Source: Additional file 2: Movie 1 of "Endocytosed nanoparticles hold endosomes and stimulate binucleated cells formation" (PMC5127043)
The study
The authors give cultured cells, mainly the mouse macrophage line RAW 264.7, 30 nm polystyrene nanoparticles labelled with FITC (green). They study how the particles are taken up and moved through the endocytic system, and how this affects the cells.

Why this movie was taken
To follow living treated macrophages over time. According to the methods, RAW 264.7 cells were kept in medium with 25 µg/ml particles at 37 °C and had been treated for about 11 h; they were filmed on a confocal microscope at 400×, 1 frame per min. There is a single panel with no untreated control. The frames shown are grey transmitted-light images with no obvious green signal, so the particles may not be visible. The text gives a 60 min recording, but the printed clock (apparently h:min:s) runs from about 5 min to 4 h 52 min; this mismatch is unexplained. Scale bar 10 µm.

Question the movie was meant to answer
What do particle-treated cells do over the filming period, including any that divide?

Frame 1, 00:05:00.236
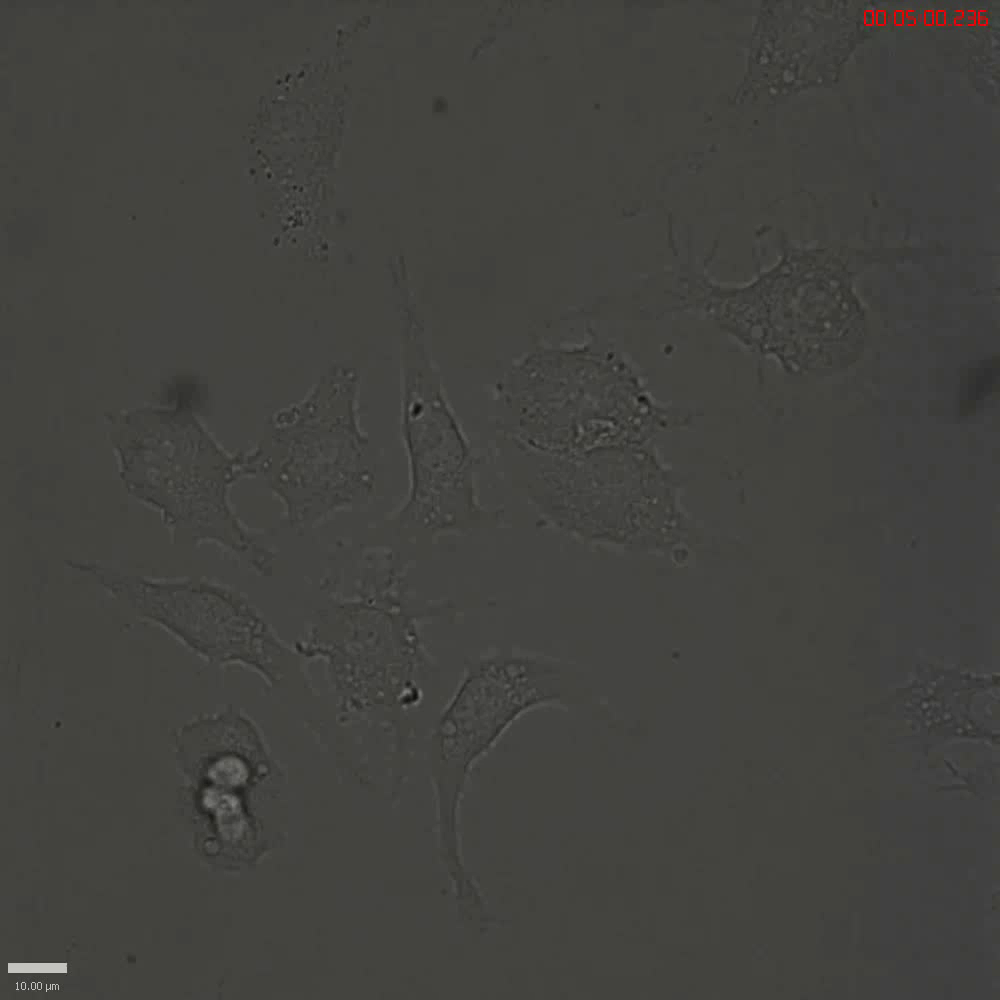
These are RAW 264.7 macrophages, adherent phagocytes that use actin-rich edges to crawl and sample their surroundings. Material they engulf or drink in normally passes through early and late endosomes to acidic, degradative lysosomes. Polystyrene resists lysosomal enzymes, so after about 11 h of exposure particles could be accumulating there. The movie asks whether such cells still move, survive and divide. Division is demanding: a spread cell must round up, segregate its chromosomes, constrict with an actomyosin ring and finally sever the bridge between its daughters.

At this point most cells are attached and well spread. Several are polarized, with long tapering processes that suggest traction and trailing-edge retraction, and two neighbours at the left touch through a thin process. Many contain round vesicles, plausibly endosomes, lysosomes or macropinosomes. Single 30 nm particles cannot be resolved here, and macrophages are often vacuolated anyway, so the vesicles do not demonstrate particle loading.

No cell is clearly in mitosis. The cell at the lower left carries a cluster of refractile globules, each several micrometres across, perhaps engulfed apoptotic remains, though they could be dying material lying on it or the cell's own fragmentation. Without an untreated control, none of these features can be assigned to the particles.

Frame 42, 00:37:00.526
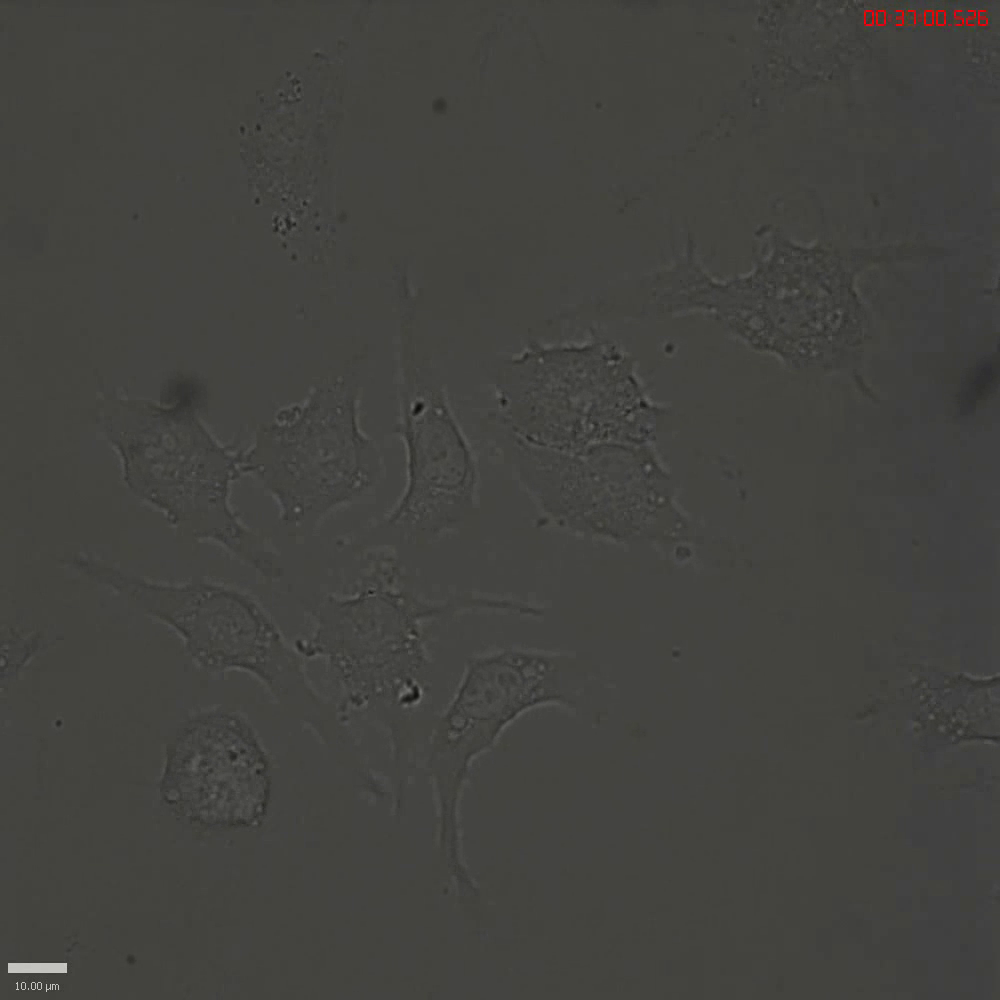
The cell at the lower left ends the interval as one spread body, having passed through a two-lobed stage. The pinched pair of thin skirts around the globules resolves into two joined lobes: the upper one flattens gradually while the lower rounds into a tense, refractile sphere. Late on, the sphere loses its refractility fairly abruptly as it flattens, and both lobes come to share one outline with no visible septum.

My earlier reading of debris or fragmentation now looks less likely, since the body re-spreads like a living cell. One explanation is failed cytokinesis: daughters still joined by cytoplasm would merge if the contractile ring relaxed before abscission, leaving two nuclei. But no furrow ingression, chromosomes or nuclei are visible here, so cell fusion, engulfment of a neighbour, or a single cell contracting and re-spreading remain possible.

Other cells stay attached and active; the central macrophage lengthens a thin process, suggesting working protrusion machinery.

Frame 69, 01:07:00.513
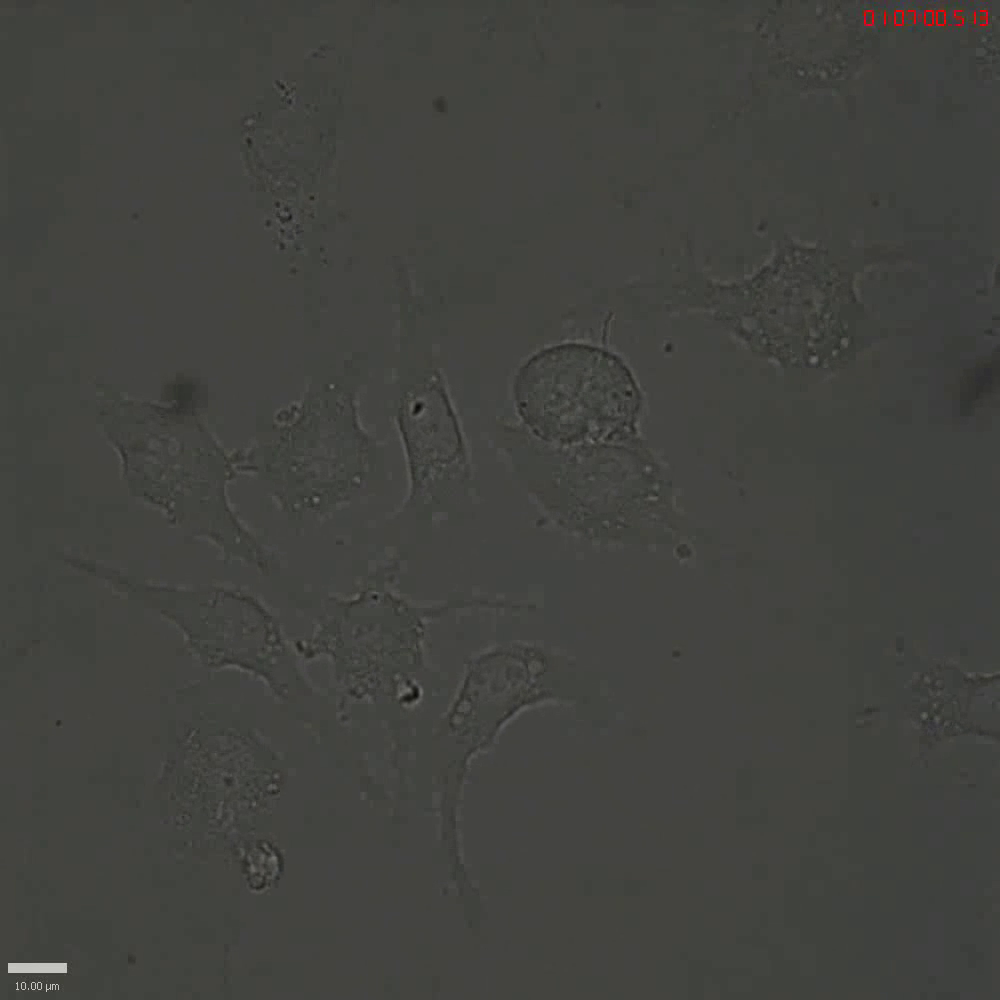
The upper cell of the touching pair right of centre is probably entering mitosis. It starts broad and ragged-edged, begins drawing in its margin late in the interval, and within roughly the last ten minutes becomes a smooth, sharply outlined dome about 20 µm wide, leaving a thin strand that looks like a retraction fibre. In other cultured cells, such rounding comes from loosened adhesions, a stiffening actomyosin cortex and raised osmotic pressure, which make room for a spindle. The smooth outline without blebs argues against apoptosis, but no chromosome plate is resolved, so simple detachment remains possible. Its neighbour stays spread, so the change is specific to this cell.

The lower-left cell keeps flattening, supporting its viability, though its nuclei remain unresolved. The refractile cluster at its lower edge probably drifted in: a similar body first appears well away, near the neighbouring cell's tail, then beside this cell. It may be captured apoptotic debris, but engulfment is not visible.

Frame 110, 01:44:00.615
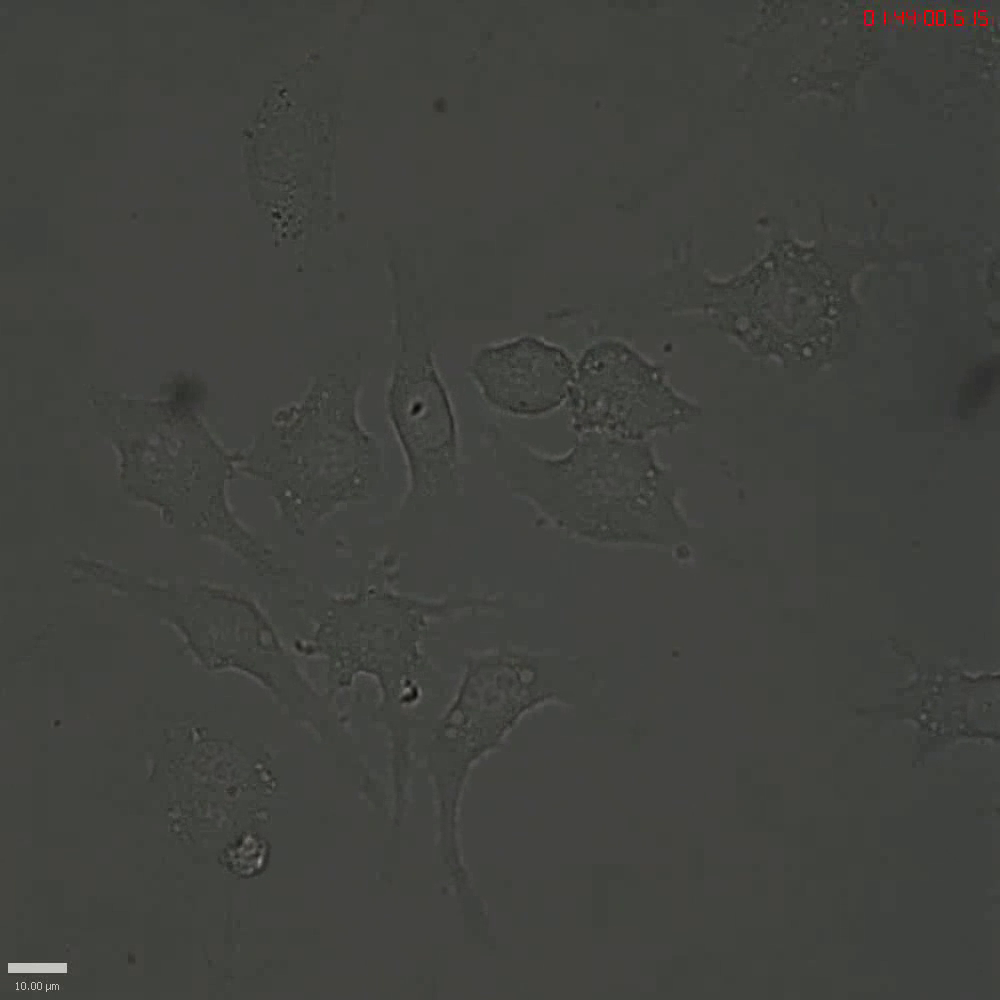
The rounded macrophage was in mitosis and now divides, which settles my earlier alternative of simple detachment. It holds its smooth, tense outline for most of the first half of the interval, lengthens along one axis, then becomes two bodies separated by a deep cleft in roughly six minutes. This slow-then-fast course fits a cell waiting until its chromosomes align, then separating them and closing an actomyosin ring, although neither spindle nor ring is visible.

Both daughters quickly relax and re-spread: one extends a pointed process while the other stays smoother and more compact. They still touch, so a midbody bridge may persist and abscission is unproven. The pointed daughter looks more granular, perhaps because vesicles clustered on that side before cleavage were shared unevenly, but particle content cannot be judged.

At least one cell in the treated culture can therefore complete furrowing. The lower-left cell remains a single spread body, so its proposed failed division is still unresolved.

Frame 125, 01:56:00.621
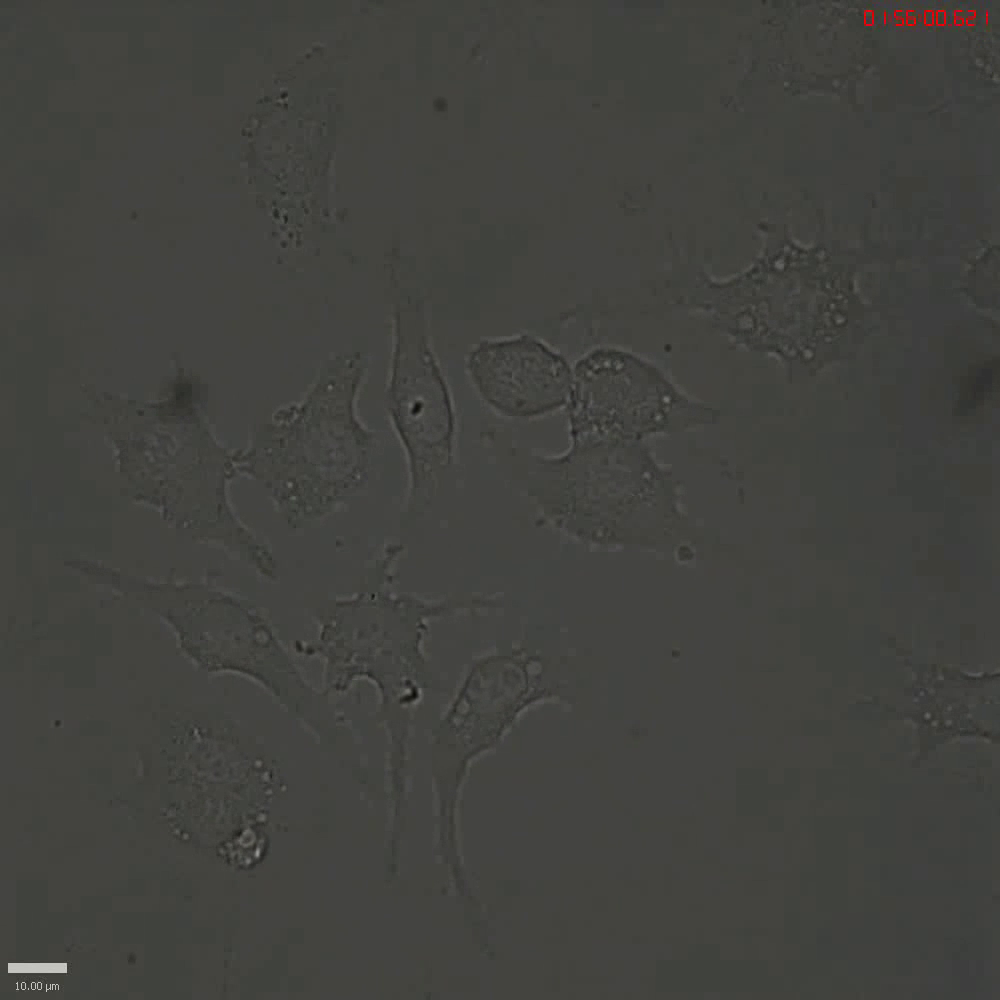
The two daughters are settling into early G1-like behaviour, rebuilding adhesions at different rates. The pointed daughter draws its process out a little further from the division site, while its sister stays smooth and compact with only slight change in outline. Neither rounds up again or merges with the other, so the cleavage is holding, but they remain pressed together and abscission is still unproven. In the pointed daughter, bright vesicles line up along the upper margin by the end, which may be endosomes and lysosomes regrouping as interphase microtubules re-form.

The lower-left cell, now very flat, shows two faint mottled zones of nuclear size, one above the other. They may be two nuclei, as expected if its two lobes had merged, but neither has a sharp envelope, and two nuclei would not separate failed cytokinesis from cell fusion. The refractile cluster overlaps this cell's edge more closely and shows a distinct round, vesicle-like body. The macrophage may be pulling debris in, but a phagocytic cup is not resolved. Elsewhere, the right-hand cell of the touching left pair narrows into an upward point and its partner's tail ends more bluntly, which fits ordinary protrusion and retraction. No further cell rounds up.

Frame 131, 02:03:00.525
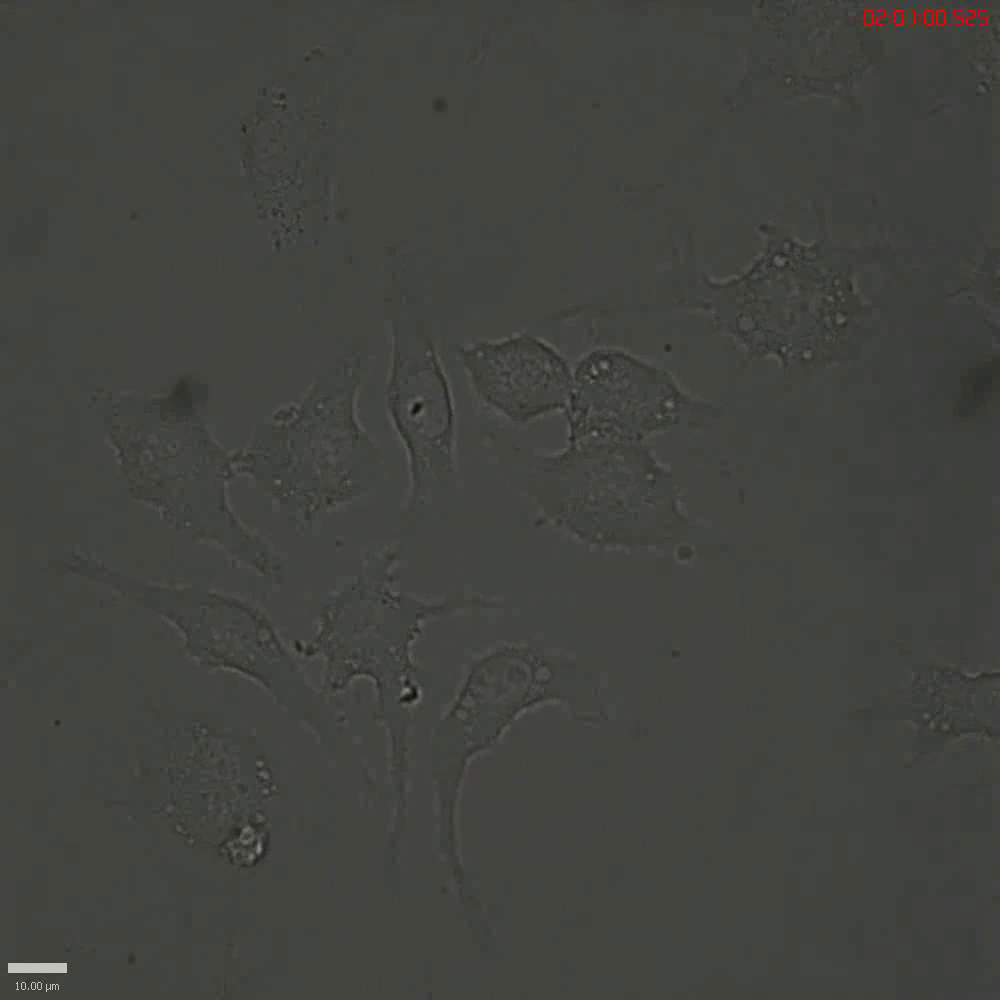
The smoother daughter is now re-spreading too. Its rounded outer end, the one facing away from its sister, draws out into a corner with straighter margins on either side, as expected when a cell forms new adhesions and pulls its cortex taut between them. This suggests that it merely lagged behind its pointed sister in post-mitotic recovery. The daughters still meet at a narrow contact, so abscission remains unproven.

In the pointed daughter, the row of vesicles along the upper margin gives way to a few conspicuous ones near the sister cell, while others lie along the border with the neighbour below. Endosomes and lysosomes may be moving along microtubules or fusing, but no fusion is resolved and focus may contribute, so the earlier row was not a stable regrouping.

The long-tailed macrophage at lower centre pushes a thin sheet forward by roughly 6 µm, mostly late in the interval, probably through branched-actin assembly. Its tail stays extended, so protrusion is running ahead of rear retraction. The refractile cluster stays at the lower-left cell's edge.

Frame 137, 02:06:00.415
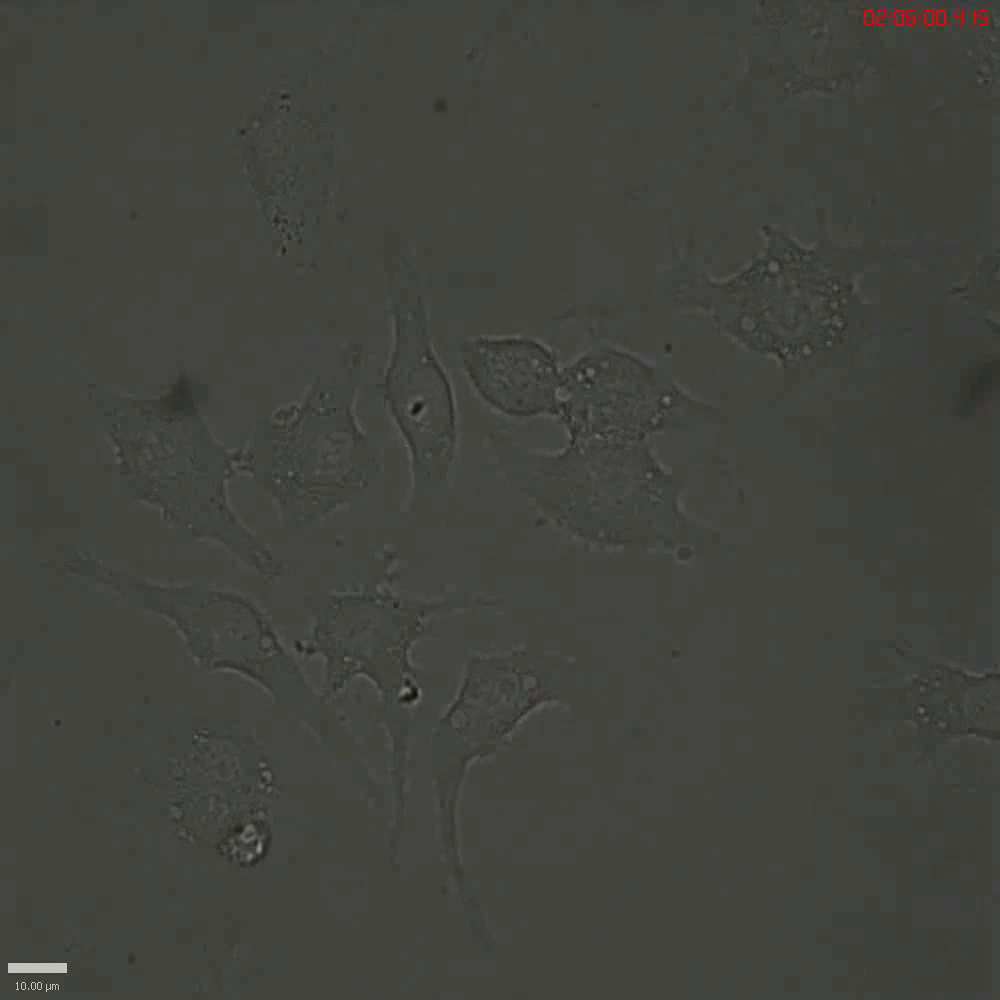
The pointed daughter is now spreading toward its sister at the old cleavage site. The thin line between them gives way gradually to a broader, ragged zone carrying a few bright vesicles, while the smoother daughter's near end draws back by perhaps 1-2 µm. New lamellipodia from the pointed daughter probably fill that space as its cortex softens, and its flatter, fainter outline agrees. A wider contact need not mean fusion: the two bodies keep separate outlines and textures, but any midbody would be hidden there, so abscission is still unproven.

The long-tailed macrophage fuses two of its vesicles. A touching pair at the base of its tail, each about 2 µm wide, becomes a single body about 3 µm wide from one minute to the next and stays single to the end, as expected if two endolysosomes or macropinosomes pool their membrane and contents. What the vesicles hold is not visible. The same cell withdraws most of the sheet it had just extended, about 5 µm within the first couple of minutes, while its tail holds. The advance was therefore exploratory: adhesions beneath it probably failed to mature before actin retrograde flow and myosin pulled it back.

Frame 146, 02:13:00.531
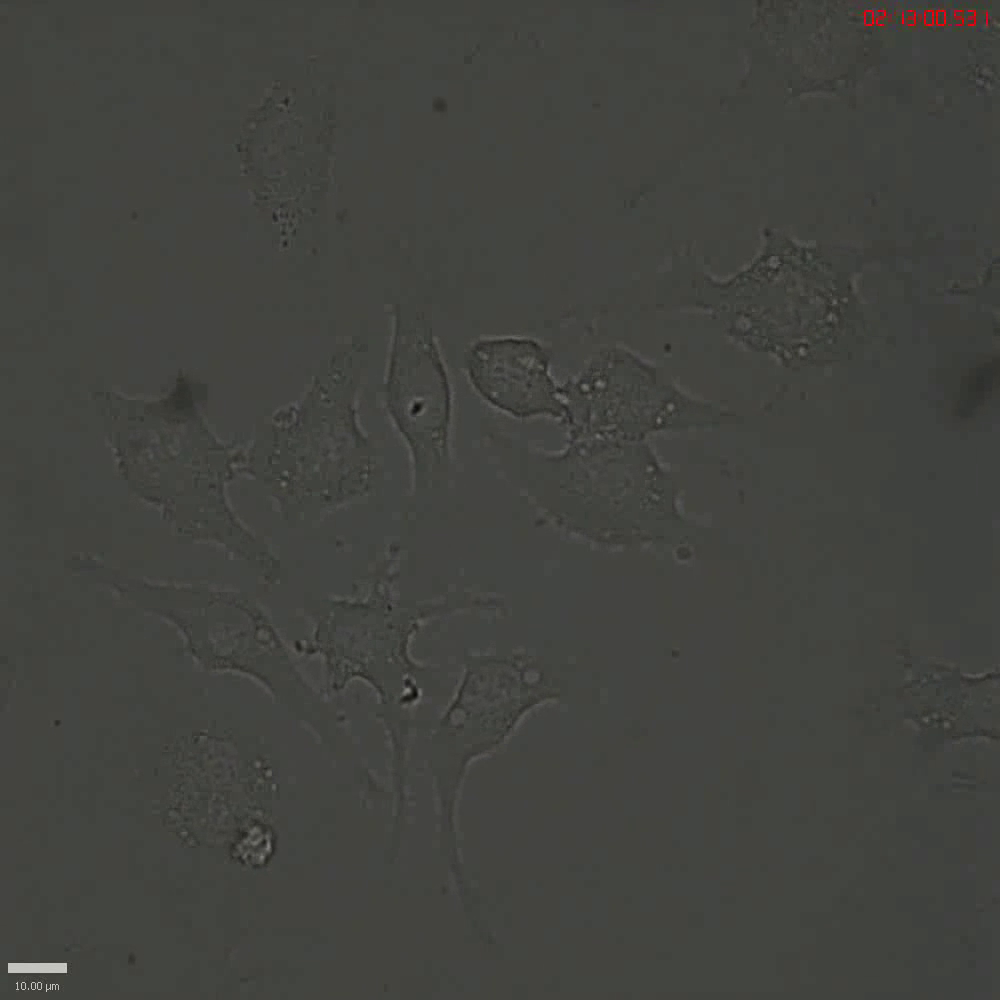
The two daughters remain attached but behave differently. The smoother one pulls its outer corner back into a blunt end and tapers toward its sister, becoming a compact teardrop with a crisper edge. Its re-spreading is therefore reversible, probably because new adhesions there let go while cortical tension is still high. The neck may be a stretched intercellular bridge or simply adhesion between separate cells, so abscission remains open. The pointed daughter stays flat and lengthens its far process by a few micrometres, with paired vesicles persisting near its sister.

The star-shaped macrophage pushes a narrow protrusion back up to the globules outside its margin, as if probing them, though no uptake is visible. The slender central cell shortens and broadens its upper process. In the long-tailed cell, the merged vacuole at the tail base stays single and its width of nearly 3 µm is roughly steady, as is the front vacuole at about 2.5 µm. Their fusion was therefore a lasting change, and no further merger or swelling follows it here.

The refractile cluster sits slightly farther out on the lower-left cell's edge, which weakens the idea that it is being drawn in.

